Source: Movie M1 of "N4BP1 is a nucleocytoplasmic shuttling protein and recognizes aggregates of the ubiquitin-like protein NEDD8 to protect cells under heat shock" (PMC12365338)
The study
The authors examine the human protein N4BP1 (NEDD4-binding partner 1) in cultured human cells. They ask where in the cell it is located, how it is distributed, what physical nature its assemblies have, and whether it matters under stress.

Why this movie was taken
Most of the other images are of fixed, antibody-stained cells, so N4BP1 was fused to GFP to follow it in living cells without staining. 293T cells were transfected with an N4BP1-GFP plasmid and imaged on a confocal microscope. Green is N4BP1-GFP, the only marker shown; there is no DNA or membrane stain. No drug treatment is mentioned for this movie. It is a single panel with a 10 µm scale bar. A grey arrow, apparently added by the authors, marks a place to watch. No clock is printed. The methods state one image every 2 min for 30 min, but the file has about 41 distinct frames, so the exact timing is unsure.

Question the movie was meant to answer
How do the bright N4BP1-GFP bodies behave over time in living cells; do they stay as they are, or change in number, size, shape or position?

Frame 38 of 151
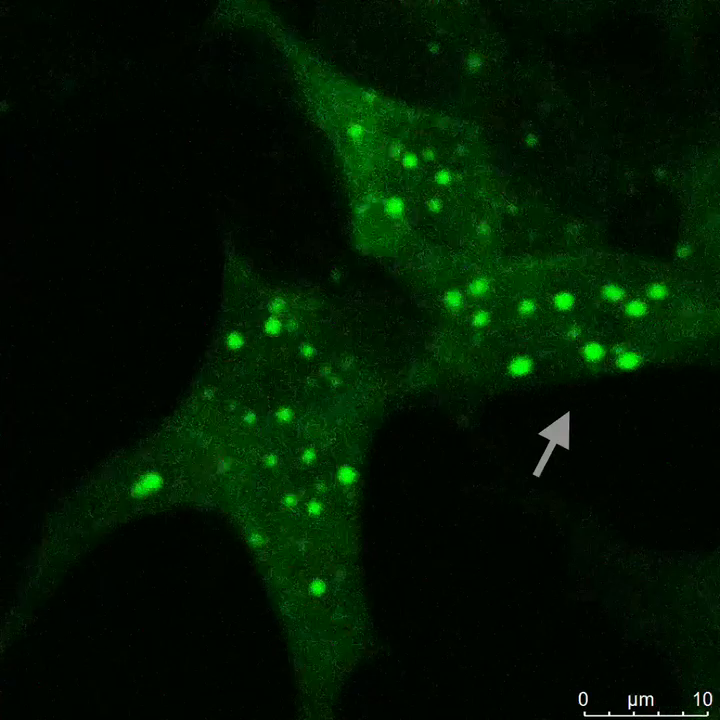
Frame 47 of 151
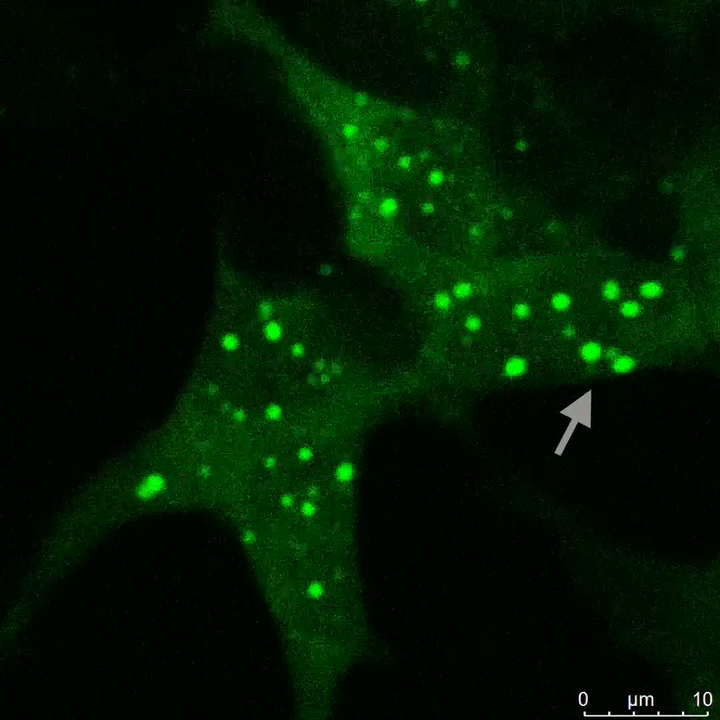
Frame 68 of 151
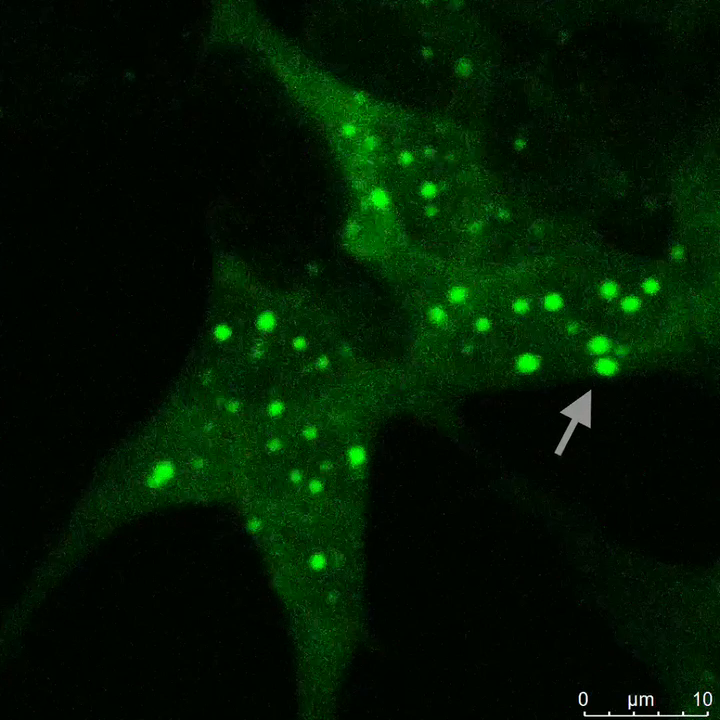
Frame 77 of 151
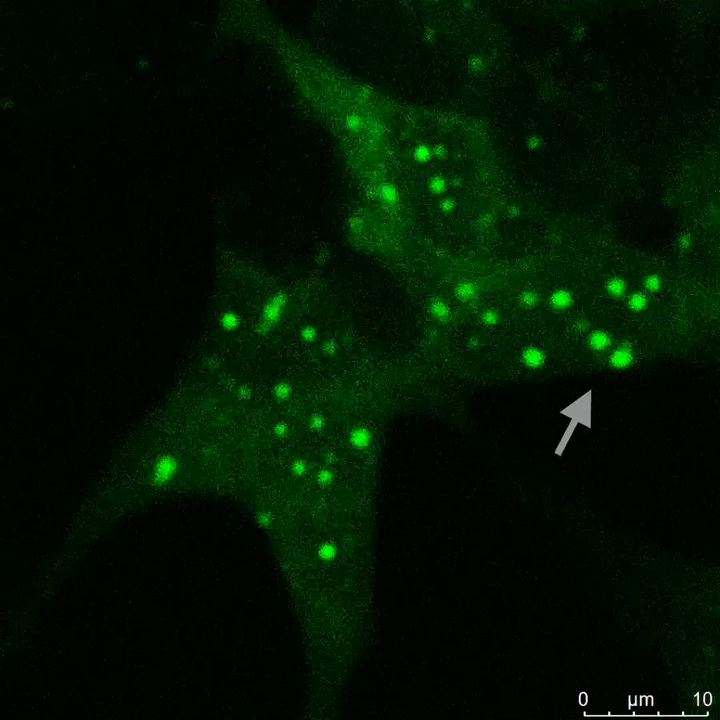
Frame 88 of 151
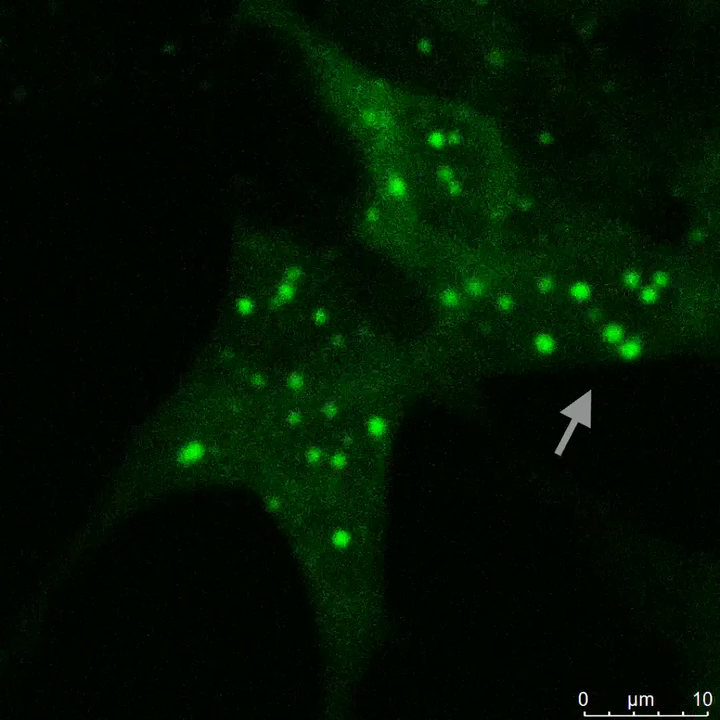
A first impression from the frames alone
Slow approach, several images of contact, then apparent merger of two large bodies. Seen: over several images the two bodies close in, back off, and close in again. Their outlines join at frame 98, a lumpy mass forms by 118, the waist is gone by 128, and one large body remains at 137. The left-hand large neighbour does not approach comparably, so the pair closes by more than local compaction. Established: liquid condensates coalesce and relax to a sphere. Inference: contact lasts about three images (perhaps 6 min at the stated 2 min per image) but the waist is lost within one, so the slow step may be draining or breaching a surface layer, not flow once a neck is open. Caution: the new oval is not stretched along the old contact line, and the large neighbour is also oval in these frames, so overlap in depth or shared motion during the scan is still possible.

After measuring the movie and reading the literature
Two N4BP1 bodies touch and may merge
Two bright N4BP1-GFP bodies in a living human cell drift together, appear joined for about four minutes and then look like one; the paper already shows this as fusion, but a second pair in the same cell looked like one body and then two again, so this movie cannot prove a true merger or say what made it slow.

What cannot be shown comes first. A true merger needs depth images, conserved unsaturated brightness or mixing of contents, and this single-plane, clipped, one-colour movie has none. The substitute tests do not decide, and some lean against merger. Of three touching pairs measured, one (the arrowed pair) ends as a single outline, seen in two images; one is double again at the end; one stays elongated throughout.

The movie asks whether N4BP1 bodies behave like liquid drops, and this pair is the authors' own example: Fig. 4E enlarges it and the text calls it fusion. Fig. 4E also fixes the clock: 15 distinct images, 2 min apart. The outlines are joined at 20-24 min and single at 26 and 28 min.

The approach is real. Centre distance falls to 1.79 um at 14 min, rises to 2.23, then falls to 1.16 um at 24 min, while the left neighbour keeps its distance. The final body is larger than that neighbour in both axes and becomes rounder. I put true merger of this pair at about 0.6.

Against it, summed brightness falls from about twice the neighbour to 1.39-1.63. A thin section through a merged sphere would also give about 1.6, so this is ambiguous. Superimposing the pair's own earlier images fits the 28-min body slightly better than one enlarged body (24.4 against 26.5), overturning my earlier test with the neighbour's image.

A second pair in the same cell is the strongest caution. It joins at 22 min, parts at 24, looks like one enlarged body at 26, the same image in which the arrowed pair turns single, and is two spots at 28. At 26 min it passes the size and shape tests for a merger. That the last spots are the same two bodies is likely from position, not proved. A left-hand doublet stays elongated, 1.40-2.05, for all 28 min.

The proposed mechanism does not follow. It rests on long contact followed by abrupt loss of the waist. Measured, the waist fills step by step, 0.10 to 0.98 over 16-24 min, with one stalled interval, 20-22 min. Blur hides the true moment of contact. Viscous contents, slow bond exchange, tethering or a hidden gap would look the same, and human nucleoli already show necks for minutes and round over hours. Cause is untested.

What is new is only timing and a caution about single-plane fusion evidence in this one movie. Fast, unsaturated z-stacks or photoconversion of one body would settle it.

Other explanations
1. Overlap in depth or close contact without merger (about 0.35). FOR: pair 2, in the same cell, joins at 22 min (waist ratio 0.87), parts at 24 (0.50), looks single at 26 and is two spots at 28 (0.33); its single look falls in the very image where the arrowed pair becomes single. The arrowed body's brightness and own-template fits allow overlap. AGAINST: no re-separation by 28 min; rounding; a 10 px (0.8 um) separation in the best fit is needed in a direction different from the last contact line. Caveat on pair 2: carrying its 26-min position forward with nine neighbours predicts (463,292); the two spots are about 18 and 13 px away, their midpoint about 11 px, while the mapping error is 2-10 px. Being the same pair is likely, not proved; a newly arrived body is possible.
2. Surface layer or draining film as the slow step (about 0.1; a mechanism within a true merger). FOR: about 4 min of joined outlines, one stalled interval, and a doublet elongated (AR 1.40-2.05) for all 28 min. AGAINST: progressive waist filling; a lumpy intermediate at 24 min; contact cannot be told from a sub-resolution gap; no interface marker; n = 1. Viscous or gel-like contents or tethering predict the same frames.
3. Scan distortion or motion as the whole cause (about 0.05). The neighbour is also oval at 26 min (AR 1.24) but at -37 rather than -2 degrees; the single outline persists at 28 min.

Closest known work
PMC12365338 (opened): the nearest; same event, same pair, reported as fusion. Left as new: contact timing, the waist measurement, and the second pair as a caution, which are re-analysis rather than a new phenomenon.
PMC6879204 (passages opened): human nucleoli approach, touch, show a neck for minutes and take hours to round; same kind of slow coalescence in living cells, different body, timescale attributed to surrounding viscosity.
PMC11788481 (passages opened): simulations where slow sticker exchange arrests condensate merging; an alternative slow step without a film.
PMC11243323 (passages opened): long coalescence times and particle-coated drops at macroscopic liquid interfaces; not cells.
PMC8316449 (abstract opening only): modelled surfactant clients keep droplets separate.
PMC8758715 (search hit only): commentary on interfacial protein clusters on condensates.
PMC8924231 (abstract opening only): ageing against coalescence.

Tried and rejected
Overlap of two copies of the left neighbour appeared to exclude overlap at 28 min (core 12.4 px or 294 px against 15.4 and 212 observed). I withdraw that: with the pair's own 16-min images as templates, overlap fits as well as or better than one enlarged body. The same test on pair 2 at 26 min favours one body (20.5 against 22.5), although that pair then shows two spots, so the shape test fails its control. The models also differ in free parameters and step size, so small rms differences mean little.
Two-component fits to the final body improve residuals slightly (17.4 to 14.9 at 28 min; 22.2 to 17.5 at 26 min), not decisive. The 10-min fit was degenerate and is not used.
Summed intensity: falls in both pairs at 26 min (arrowed 1.84 to 1.39; pair 2 1.45 to 1.11), so it does not separate merger from overlap; clipping at 255 and focus changes weaken it.
A common scan stretch: neighbours share no direction.
Literature searches found no other N4BP1 fusion study; general searches for contact without fusion gave the papers listed.

